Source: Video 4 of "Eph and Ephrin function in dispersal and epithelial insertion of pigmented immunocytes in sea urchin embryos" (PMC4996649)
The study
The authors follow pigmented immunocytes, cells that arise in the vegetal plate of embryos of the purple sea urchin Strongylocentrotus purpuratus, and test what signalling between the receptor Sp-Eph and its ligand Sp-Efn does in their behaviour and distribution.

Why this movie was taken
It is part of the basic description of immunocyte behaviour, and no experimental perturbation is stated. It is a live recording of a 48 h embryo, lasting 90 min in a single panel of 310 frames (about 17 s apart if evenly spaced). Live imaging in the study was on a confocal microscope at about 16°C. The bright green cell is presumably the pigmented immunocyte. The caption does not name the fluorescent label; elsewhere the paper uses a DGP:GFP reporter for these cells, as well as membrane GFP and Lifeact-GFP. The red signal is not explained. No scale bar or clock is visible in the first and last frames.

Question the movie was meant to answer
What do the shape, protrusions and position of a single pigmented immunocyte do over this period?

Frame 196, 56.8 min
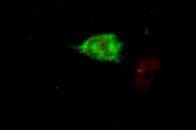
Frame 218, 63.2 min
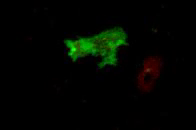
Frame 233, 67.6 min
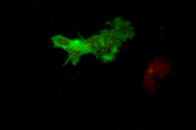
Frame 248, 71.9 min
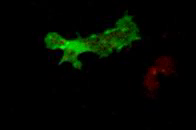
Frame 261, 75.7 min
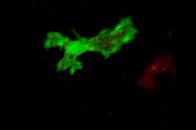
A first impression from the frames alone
Two cells with no lasting contact leave the compact state at nearly the same time. In the frames, the immunocyte holds a compact body for about 50 min. From about 53 min it elongates and by 72 min it is forked. The neighbour is oval with a closed hollow until about 49 min, is longer by 51-54 min, and becomes an open crescent and then a branched shape. One process thread may touch the neighbour near 55 min, but the neighbour already looks longer by then, so that touch is a poor trigger for both changes. Inference: a shared cue (a tissue signal, tissue tension or accumulated light dose) may switch these cells from local probing to spreading. The main rival is both cells tilting or drifting into the section, because both channels gain signal later.

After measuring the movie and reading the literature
Two cells spread, but not measurably in step
In one sea urchin embryo, a pigmented immune cell and a dimmer neighbour both lengthen and spread within 90 minutes, but which one goes first depends on the measure, so a single pair cannot show a shared switch.

The first reader saw two cells leave a compact state at nearly the same time and proposed a shared cue. There is 1 such pair in 1 movie. The tests that would settle it (depth stacks, many pairs, varied light) cannot be run on this file, so the cause is untested.

What is seen: the bright immunocyte switches. Its body holds for about 50 min, then area, long axis and aspect ratio all bend at 54.8-57.1 min, and it is forked by 72 min. The break survives a self-scaled area measure.

The dim red neighbour has no single switch. Its long axis bends at 44.3 min, about 12 min before the immunocyte's; its steep area growth starts at 76.3 min, about 19 min after. Its visible section was already growing in the first 27 min, from 262 to 459 pixels. So the order of the two cells depends on the measure.

Some measures do support the reader. Both cells reach a fifth of their area rise at 61-62 min and half their signal rise at 74-76 min, and the neighbour's signal first bends at about 56 min. The coincidence in signal fits a shared change of section depth at least as well as a biological cue, since both cells gain in-plane signal from the start. Depth alone cannot readily make the immunocyte's new lobes and filopodia, but it may explain much of the neighbour.

The reader was right that the touch is a poor trigger: a green process reaches the neighbour at 54.5-55 min, after its lengthening began.

No other movie repeats the test: 0 of 5 shows a compact-to-spread pair. In Video 2, 5 followed pigment masses change shape in different directions, but they are already inserted and the segmentation is rough.

The source paper describes this movie as an immunocyte inserting into ectoderm and becoming dendritic. The passages read do not mention the neighbour or compare timing, and none of its seven figure files plots this. A synchronous pigment-cell response is known in Vibrio-exposed larvae, but from stellate to round.

I conclude that separate schedules of ordinary insertion, with section-depth change added, is most likely (about 60%), depth as the main cause next (22%), a shared cue possible (12%). The neighbour's identity as an immunocyte is inference: pigment-cell autofluorescence is reported, but the red channel is unexplained.

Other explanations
1. Tilt or drift into the section as the main cause, about 22%.
For: in-plane signal rises in both cells from the start; half-rise of signal coincides within 1.4 min; the neighbour's section grows long before any shape change.
Against: the green cell makes new forks, lobes and filopodia. Its edge gradient over peak shows no clear blur-to-sharp shift at 50-60 min (0.96-1.01), though it is higher after 74 min (1.11-1.26), which fits some later change of focus. Steep area breaks differ by 19 min. No z-stack, so not excluded.

2. Shared cue (tissue signal, tension or light dose), about 12%.
For: the close 20% area and 50% signal times, and a first red signal break at 55.9 min.
Against: the order of the two cells reverses between long axis and area; 1 pair; no dose control. Video 2 is no real test.

3. Contact or granules act on the neighbour, about 5%.
For: process and granules at its edge at 51-55 min, steep spreading 20 min later.
Against: its long axis bends at 40.8-47.8 min, before the process arrives; granules lie between the cells from frame 1.

About 1% is left for anything else.

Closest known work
Nearest: PMC4996649 (opened). Same movie and same compact-to-dendritic change; in the passages read it describes one cell and makes no timing comparison. What is left as new is only the measured timing of 1 neighbour, of unknown identity, relative to it.
PMC5457136 (opened): after Vibrio exposure larvae show a 'synchronous and robust' set of responses over 24 h in which a subset of pigment cells go from stellate to rounded. A shared external cue, but the opposite direction, older larvae and an hours scale.
PMC5660111 (opened): same stellate-to-round response, and surveillance-like motility without challenge.
PMC6981155 (opened): cites autofluorescence of embryonic and larval pigment cells and shows it in adult red spherule cells; a possible but untested source of the red signal.
PMC2963794 (abstract only): fly renal tubule cells intercalating into epithelium with cues from neighbours.

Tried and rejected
My first draft put elongation onsets within 3-7 min; that compared aspect ratio in one cell with long axis in the other. The like-for-like test gives about 12 min for long axis and no usable value for the neighbour's aspect ratio, so it was dropped. Single-break fits on the neighbour were unstable (29-82 min by measure and threshold). Its solidity was rejected as threshold- and granule-dependent. Opening the mask did not fully remove the 52-55 min granule artefact. Contact as trigger was rejected on order of events. Saturation is minor: at most 20 pixels at 250 or above in the sampled frames. Video 2 tracking lost several cells and merged two. The bootstrap uses smoothed curves and a grid of about 1.2 min, so its narrowest ranges are too tight.

